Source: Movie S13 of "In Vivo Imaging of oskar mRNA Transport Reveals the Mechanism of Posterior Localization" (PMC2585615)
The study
The authors film fluorescently labelled oskar mRNA particles in living Drosophila egg chambers, track them, and compare wild type with mutants, to test competing ideas about how the mRNA reaches its place in the oocyte.

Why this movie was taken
It tests the role of kinesin, a motor that moves towards microtubule plus ends. Left ("wt"): wild-type oocyte. Right ("Khc27"): oocyte from a germline clone of a null allele of the kinesin heavy chain. Small bright spots are oskMS2 mRNA, carrying MS2-binding sites and labelled by MS2-GFP. Larger grey round structures are yolk vesicles, also visible in wide-field imaging. The oocyte posterior is to the right. Wide-field deconvolution microscopy, single focal plane, greyscale; both sides play at the same speed, 0.6 s per frame. The opening view has 20 µm scale bars; a later close-up has a 5 µm bar and coloured lines tracing selected particles. No clock is printed; the exact duration is not stated.

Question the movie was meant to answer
How are oskar mRNA particles distributed, and how do they move, in oocytes with and without kinesin heavy chain?

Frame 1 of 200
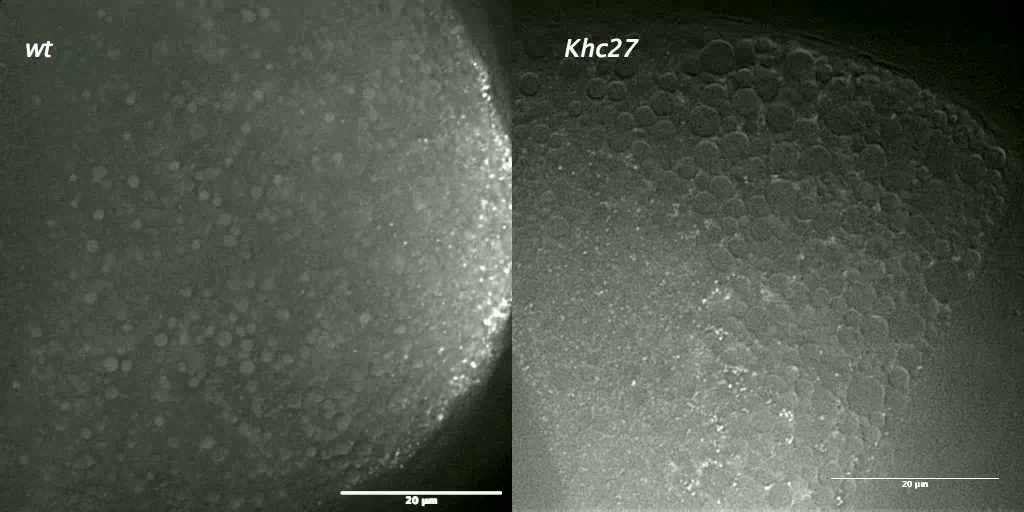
The oocyte is a single large cell that must place oskar mRNA at its posterior pole, where Oskar protein organises the pole plasm that specifies the germline and abdomen. Nurse cells make the mRNA and pass it into the oocyte at the anterior. From other work, it travels there in particles with many proteins, and kinesin heavy chain, walking toward microtubule plus ends, is needed to bring it to the posterior. What is disputed is whether kinesin carries particles directly along a weakly biased microtubule network, or acts through the cytoplasmic flows it also drives, or both. Removing the motor tests this.

In wild type, much of the oskar has already arrived: MS2-GFP particles pack into a crescent against the posterior cortex, few stand out deeper inside, and yolk vesicles are dispersed through the cytoplasm. In the Khc-null oocyte no such crescent has formed. Its particles lie in the interior, many clustered where finely granular cytoplasm meets a thick layer of crowded yolk vesicles lining the cortex. That layering probably reflects lost kinesin-dependent mixing, leaving yolk near where it was endocytosed. So the mRNA enters the mutant oocyte but is not delivered; whether its particles still move, one frame cannot tell.

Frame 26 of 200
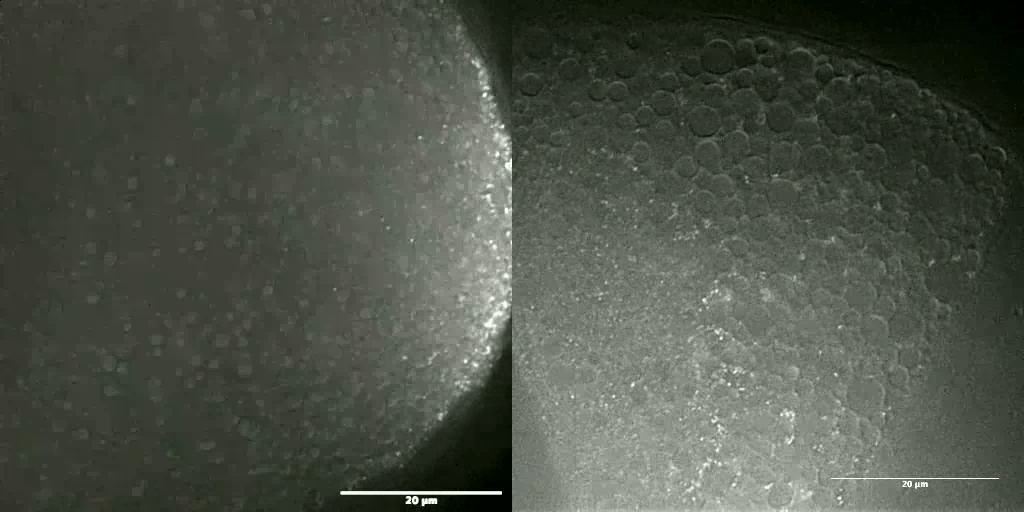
Over these roughly 15 s, the Khc-null oocyte holds almost all of its contents still. Its brightest oskMS2 clusters keep the same arrangement at the inner edge of the yolk layer, and the yolk vesicles stay within about 0.1 µm of where they were. This supports the earlier idea that bulk mixing is lost; in other work this null allele blocks all cytoplasmic flows in the oocyte (PMC2034408). Yet not every particle is stuck. In the first 5 s, one faint particle in the granular cytoplasm makes a straight run of almost 3 µm away from the posterior, past stationary neighbours, so another motor probably still acts.

In wild type, the posterior crescent persists without obvious growth, so most of its mRNA is probably anchored, as other work indicates, and individual arrivals would add little in this time. The interior is gently stirred: patches of yolk jostle by a few tenths of a micrometre, with no common direction, and more than in the mutant. A few isolated spots barely move, while one faint particle runs about 5 µm, mostly laterally, in the first 5 s. Particles are therefore not all in transit at once. The fading of the interior signal also affects the yolk, so it probably reflects bleaching or display changes, not mRNA loss.

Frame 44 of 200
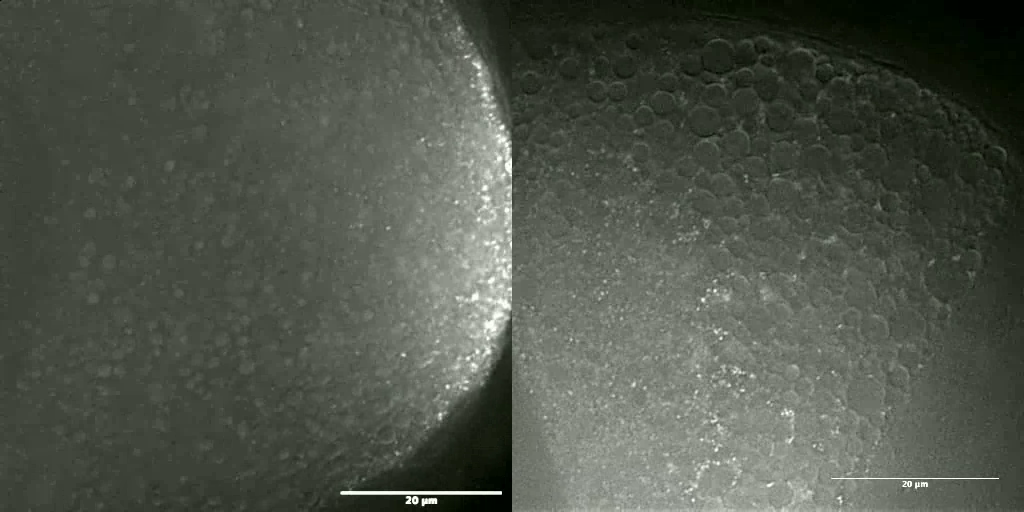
In wild type, the posterior oskar pool is stable as a whole but not frozen in detail. Over about 11 s the crescent keeps its extent along the cortex, while mRNA on its inner side is drawn inward: within about 3 s a row of MS2-GFP spots extends some 2 µm deeper, and its leading part then gathers into a bright spot that lasts for several seconds. The row grows from the crescent toward the interior, so these are not new arrivals. Transport along a microtubule could do this, as could local cytoplasmic movement. Farther inside, one particle runs about 4 µm away from the pole at some 0.6 µm/s, passing no obvious moving neighbours, which fits a motor better than flow.

In the Khc-null oocyte, the clusters and surrounding yolk again hold position. Several of the brighter particles in the granular cytoplasm also stay in place, so being wedged among yolk cannot be the only reason for immobility. Fainter specks change too much between frames to follow, so short runs remain possible.

The wild-type interior has brightened again, so the jumps in brightness are display fluctuations. The yolk has nevertheless lost about a third of its contrast since the start, probably through bleaching or a slow change of focus.

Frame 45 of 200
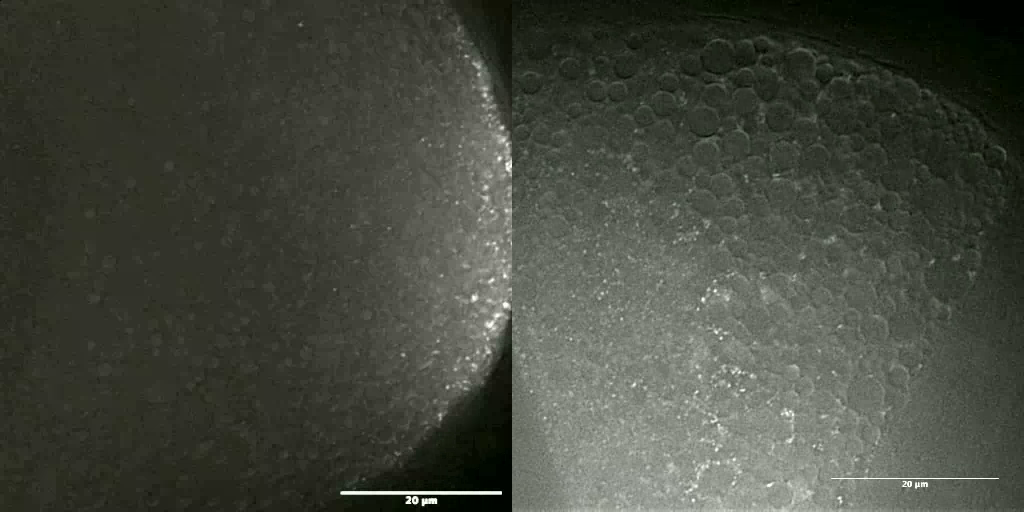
Neither oocyte visibly redistributes its oskar mRNA over this single 0.6 s step. In wild type the crescent stays along the posterior cortex, and several isolated MS2-GFP particles a few to about ten micrometres inside it keep their positions, so these are paused or tethered at this moment. The row reaching inward also persists, with its brightest particle in place. The cytoplasm and yolk dim together with the crescent, far too quickly for mRNA loss or degradation, so this is again a brightness fluctuation and it hides faint particles.

In the Khc-null oocyte the clusters at the yolk boundary and the neighbouring vesicles likewise stay put.

This stillness says little about transport itself. In other work, oskar particles run at roughly half a micrometre per second, so even an active one would advance only about 0.3 µm here, near the limit of what can be seen.

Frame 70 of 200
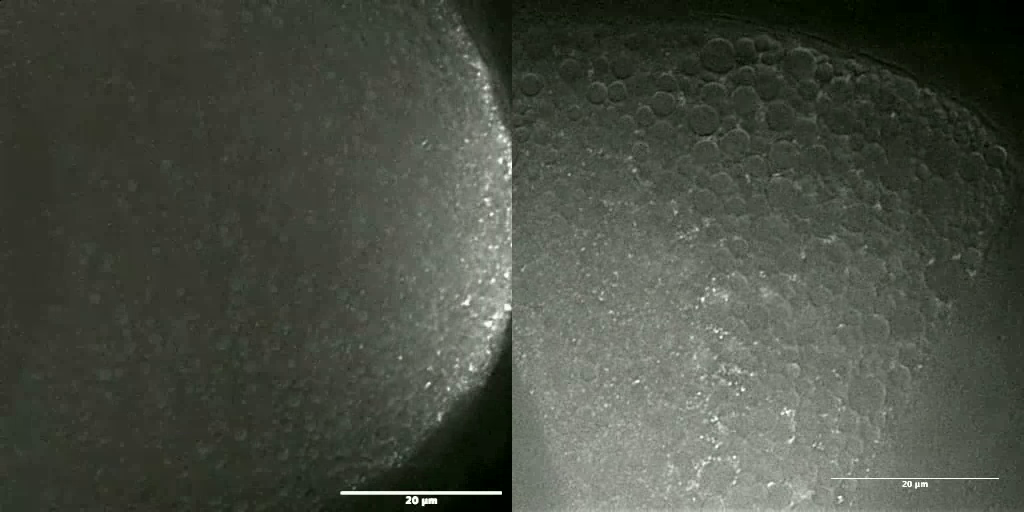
In wild type, the posterior pool holds its extent while individual particles within it still make small moves. The brightest MS2-GFP spot in the row on its inner side edges just under a micrometre away from the cortex in the first 5 s or so, then stays nearly still, while the cortical spot beside it holds position. Because its neighbour stayed put, whole-oocyte drift is unlikely. A local cytoplasmic movement or a brief, slow motor-driven step could explain it; the pace, below 0.2 µm/s, is slow for a sustained run.

Deeper inside, the two states of the mRNA coexist. At least one bright isolated particle keeps its place for the full 15 s, probably tethered or without an engaged motor, while others run 2 to 3 µm toward the posterior and one begins to move away from it. Nearby particles therefore differ in whether their motors are engaged, which shared flow would not produce.

In the Khc-null oocyte, the clusters again keep their arrangement, some curving around the edges of yolk vesicles. The mRNA there is thus confined to the cytoplasm between vesicles, and neither transport nor stirring visibly clears it.

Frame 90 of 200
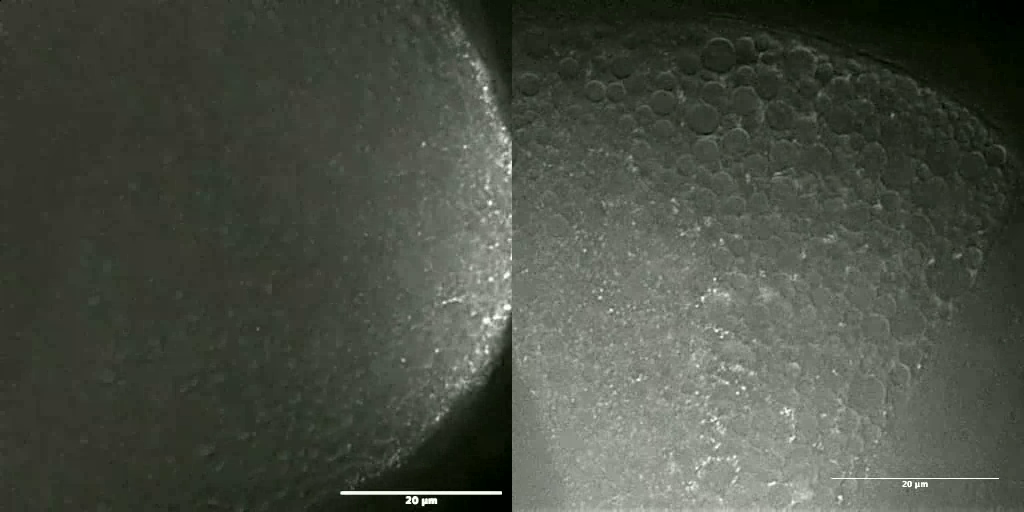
In wild type, oskar mRNA at the inner side of the crescent again spreads away from the posterior cortex along a narrow line. The compact bright MS2-GFP spot followed earlier changes little for about 6 s; then, within roughly 4 s, a leading part moves about 2.5 µm deeper at some 0.6 µm/s while the brighter rest follows more slowly, about 1.5 µm in all, and dims. The leading pace fits motor-driven movement along a microtubule and is much faster than the earlier creep. The nearby cortical spot and an isolated particle deeper inside stay put, so bulk flow is unlikely, though a local flow or particles entering focus could contribute. If it is transport, kinesin on a microtubule with its plus end inward, or a minus-end motor, could explain it; either way, movement near the pole need not be posteriorward.

The Khc-null oocyte shows no comparable rearrangement: its clusters and neighbouring yolk vesicles keep their places. One single particle in the granular cytoplasm does shift, by a little over a micrometre away from the posterior in about 3 s, so the stillness is not complete.

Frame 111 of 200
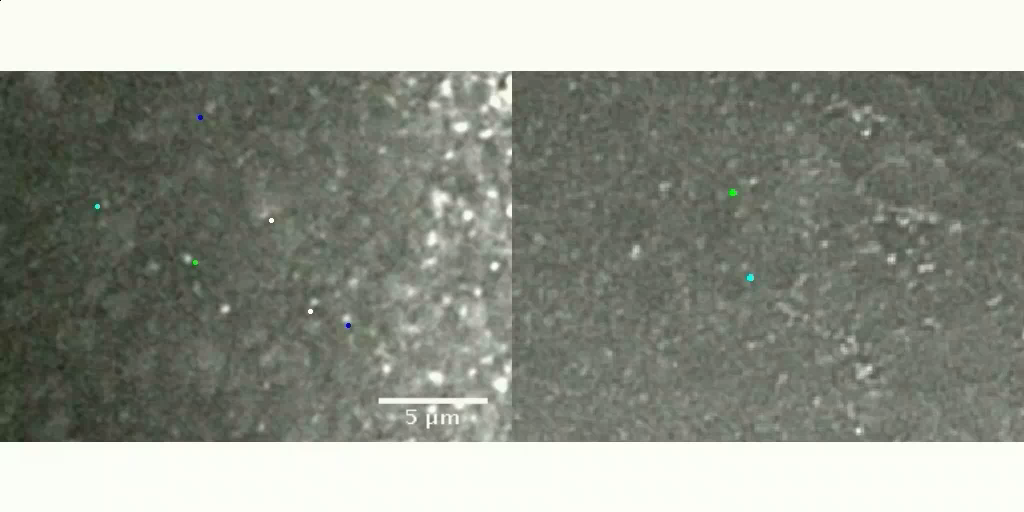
The wild-type oocyte holds oskar mRNA in two settings near the pole: a dense posterior band, about 5 µm deep, and sparse single MS2-GFP particles in the cytoplasm beyond it. The six particles now marked for tracking belong to the second group, roughly 8 to 19 µm from the posterior. These are the ones that can show transport, since most mRNA in the crescent has probably already been captured.

In the Khc-null oocyte, two marked particles lie in granular cytoplasm a few micrometres from the stationary clusters at the yolk boundary. That makes them candidates for movement without kinesin heavy chain, perhaps by dynein, another kinesin or diffusion, so the earlier stillness of the clusters need not apply to all the mRNA.

This close-up is not a later stage. Its particles and yolk match the opening moment in both oocytes, so the system is being shown again from the start, after about 12 s in which a still image was held. No track has length yet, so speed and direction are unknown, and a hand-picked set of six versus two does not measure mobile fractions.

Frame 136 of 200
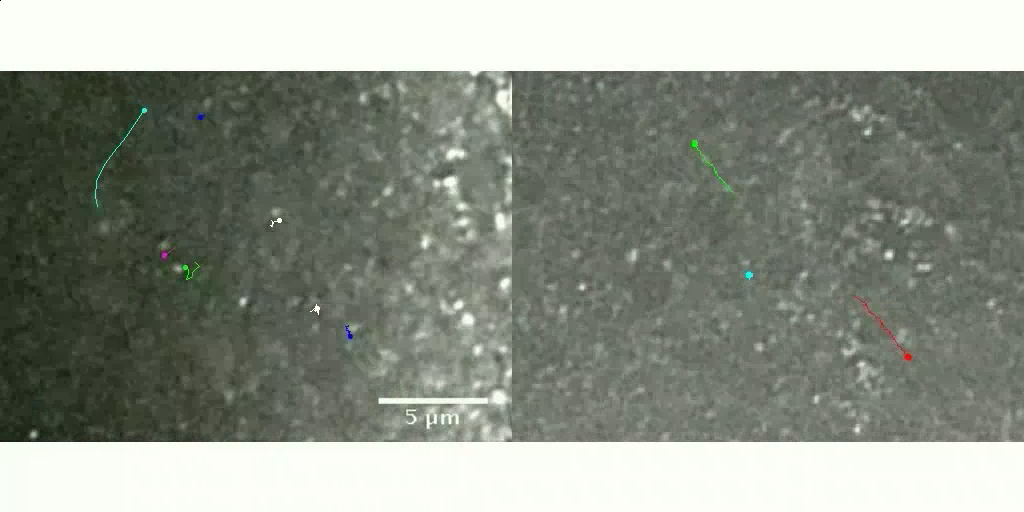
Tracking the same opening 15 s shows that both oocytes have oskar particles making directed runs, so some movement persists without kinesin heavy chain. In wild type, one particle follows a smooth, gently curved path of about 5 µm within 5 s, roughly 1 µm/s. This fits a motor on a microtubule, yet the route is mostly lateral with only about 2 µm of posterior progress, as expected if the tracks are only weakly biased. Five other marked particles just jitter within about a micrometre, probably tethered or between runs.

In the Khc-null oocyte, one particle runs almost 3 µm away from the posterior and a newly marked one about 3.3 µm toward it, both near 0.6 µm/s, while another marked particle and the clusters stay put. The second run is faint and rests mainly on the authors' track. Opposite, straight runs among still neighbours argue against diffusion or bulk flow; dynein or another kinesin could drive them. The clusters are thus immobile during the very seconds in which single particles move, and in other work most oskar particles in Khc nulls are non-motile while a small fraction moves actively (PMC3823658). Where tracks stop lengthening, a pause or loss of focus are both possible.

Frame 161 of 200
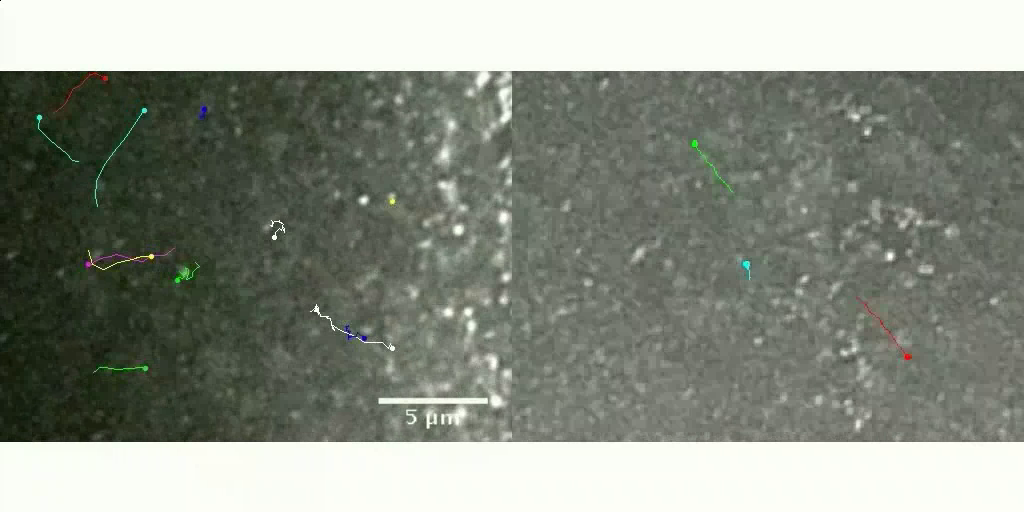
Wild-type oskar particles switch between waiting and running, and their runs point both ways. One particle that had only jittered sets off after about 5 s and gains roughly 3.5 µm toward the posterior, its fastest stretch near 0.9 µm/s. This supports the "between runs" reading over permanent tethering. Another particle, marked only just before this interval beside a stationary bright one, runs about 4 µm away from the pole at some 0.6 µm/s. Some 4 s after it stops, a particle at its stopping point returns about 3 µm along nearly the same path. A second spot stays behind there as this one leaves, so at least two particles are present: the returning one may be a different particle, or one that split off, and need not be the first reversing. Either way, steady flow could not do this, and an antiparallel bundle or opposing motors could. Of six runs, four progress posteriorly and two anteriorly, consistent with the weak bias measured elsewhere, about 65% posterior (PMC5643094), though this sample is small and hand-picked.

In the Khc-null oocyte, neither earlier run lengthens, one particle shifts about 0.5 µm and stops, and the clusters stay put. Motion without kinesin thus appears sparser here, but unmarked particles could be moving.

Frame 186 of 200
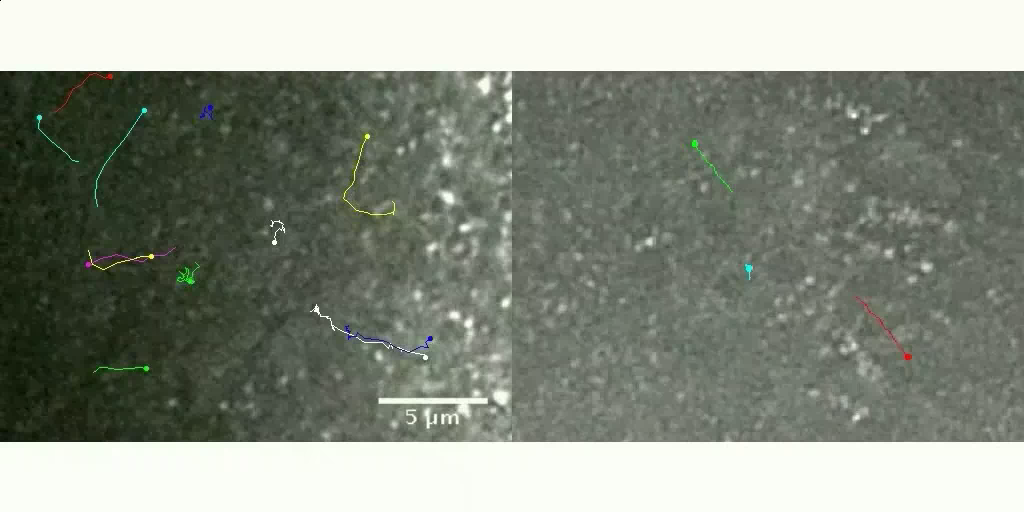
Wild-type oskar particles seem to share tracks but move independently along them. A particle that had only jittered runs about 3 µm toward the posterior within 5 s, at nearly 1 µm/s in its first stretch. It follows almost the same path as the earlier posterior runner and passes it while that one is paused. The paused particle later resumes, gaining about 1.5 µm. Both end near the inner side of the posterior pool. Flow would carry neighbours together, so this suggests a shared microtubule or bundle, with each particle's motors engaging separately.

Another particle heads about 2 µm away from the pole, then turns sharply and runs roughly 3 µm laterally, while a bright particle close by barely moves during the outward leg. It probably switched microtubules, perhaps also motors. Delivery therefore looks like a biased walk rather than a fixed route.

In the Khc-null oocyte, no marked particle starts a new run in these 15 s and the clusters stay put, consistent with rarer motion without kinesin, though only three particles are marked.

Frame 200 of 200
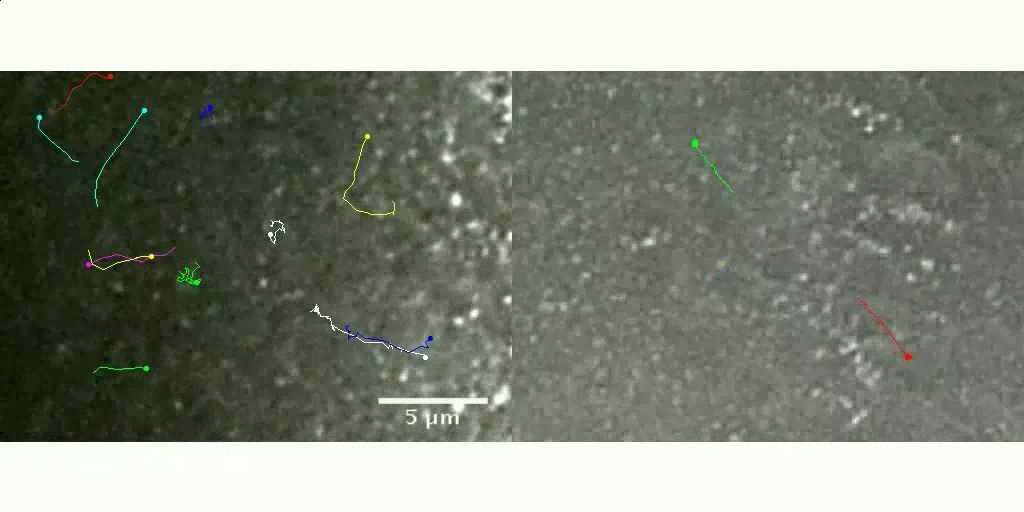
Oskar particles can also switch from waiting to running without kinesin heavy chain. In the Khc-null oocyte, the last of the three marked particles, which had stayed nearly still, sets off after about 4 s and moves roughly 1.4 µm away from the posterior. Its fastest stretch is near 0.5 µm/s, and it slows by the end. The clusters stay put, so flow is unlikely; dynein or another kinesin probably engages intermittently. Its track then disappears, but a spot is still present where it ended. Another particle already sat there, so the two may have met, and nothing suggests that the mRNA was lost. Three marked mutant runs, two of them away from the pole, are too few to establish a bias.

In wild type, no marked track gains a new run; two particles jitter within half a micrometre or so, while spots in the posterior pool shift slightly. Overall, kinesin is not needed for every run, but without it the mRNA forms no posterior crescent here. That fits a role in making runs frequent and net posterior, though this small, hand-picked set cannot measure either.

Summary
The oocyte concentrates oskar mRNA at its posterior, where Oskar protein organises the pole plasm. In the overview (0 to about 53 s), wild type already holds a posterior crescent. Its extent stays stable while particles on its inner side shift: mRNA is drawn inward by about 2 µm at about 18 to 21 s and again by about 2.5 µm at about 48 to 52 s. The Khc-null oocyte has no crescent in view. Its clusters sit still where granular cytoplasm meets packed yolk, probably because both delivery and stirring are impaired; its yolk moves by no more than about 0.1 µm in 12 s, against a few tenths of a micrometre in wild type.

The tracked close-up (from about 66 s of playback) replays the same 53 s, so its runs happen while the clusters are still and the crescent is stable. Particles alternate between waiting and directed runs. Wild-type runs of about 2 to 5 µm, mostly at 0.6 to 1 µm/s, go posteriorly, anteriorly and laterally. Three marked Khc-null particles also run, one away from the pole and one toward it within the first 7 s and one away from it at about 50 s. Wild-type delivery therefore looks like a biased walk, probably on weakly oriented microtubules, ending in capture at the posterior.

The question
The movie answers this partly. Distribution is clear: a posterior crescent in wild type, and interior particles and yolk-boundary clusters without kinesin heavy chain (frames 1, 45, 90). Movement is clear in kind: particles of both genotypes make directed runs, so kinesin heavy chain is not needed for every run (frames 136, 161, 200); the one posteriorward mutant run is faint. Run frequency, speed and directional bias are not settled. Motion looks sparser in the mutant, as other work reports (PMC3823658), but the tracks are few and hand-picked, one focal plane hides particles that leave focus, and each genotype is one oocyte. Wild-type speeds would be about 10% lower if its frames are 0.67 s apart, as stated for another movie of this same recording. The movie also cannot separate direct kinesin transport from kinesin-driven mixing as the cause of the crescent, nor from a change in the tracks: in other work fewer microtubules grow to within 20 µm of the posterior in this mutant (PMC5643094).

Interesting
1. In the Khc-null oocyte, clusters curve around yolk vesicles and stay put while nearby single particles run at the same time. The mRNA may be trapped between vesicles or bound to a static scaffold. The stillness is clear; its cause is not. Photobleaching would test exchange. A slow kinesin allele, which in other work suppressed premature streaming in a capu mutant and restored its posterior Oskar crescent (PMC2034408), could help separate mixing from motor loss.

2. In wild type, mRNA beside the crescent draws out inward twice (frames 30 to 35 and 80 to 90), so the pool's inner edge may exchange particles while its cortical part stays anchored. Confidence is moderate, because particles entering focus could contribute. Photoactivating the pool and imaging in three dimensions would test it.

3. Wild-type particles share paths, travel them in opposite directions and turn sharply (frames 136 to 186). Where one outward run ended, two spots were visible as the return run began, so different particles may use one bundle in both directions. Bundles of mixed polarity or switching between motors could explain this. I am fairly confident of shared paths, less so of the mechanism. Imaging oskar with EB1 and acutely inhibiting dynein would distinguish them; dynein inhibition in Khc-null oocytes would test what drives the remaining runs.

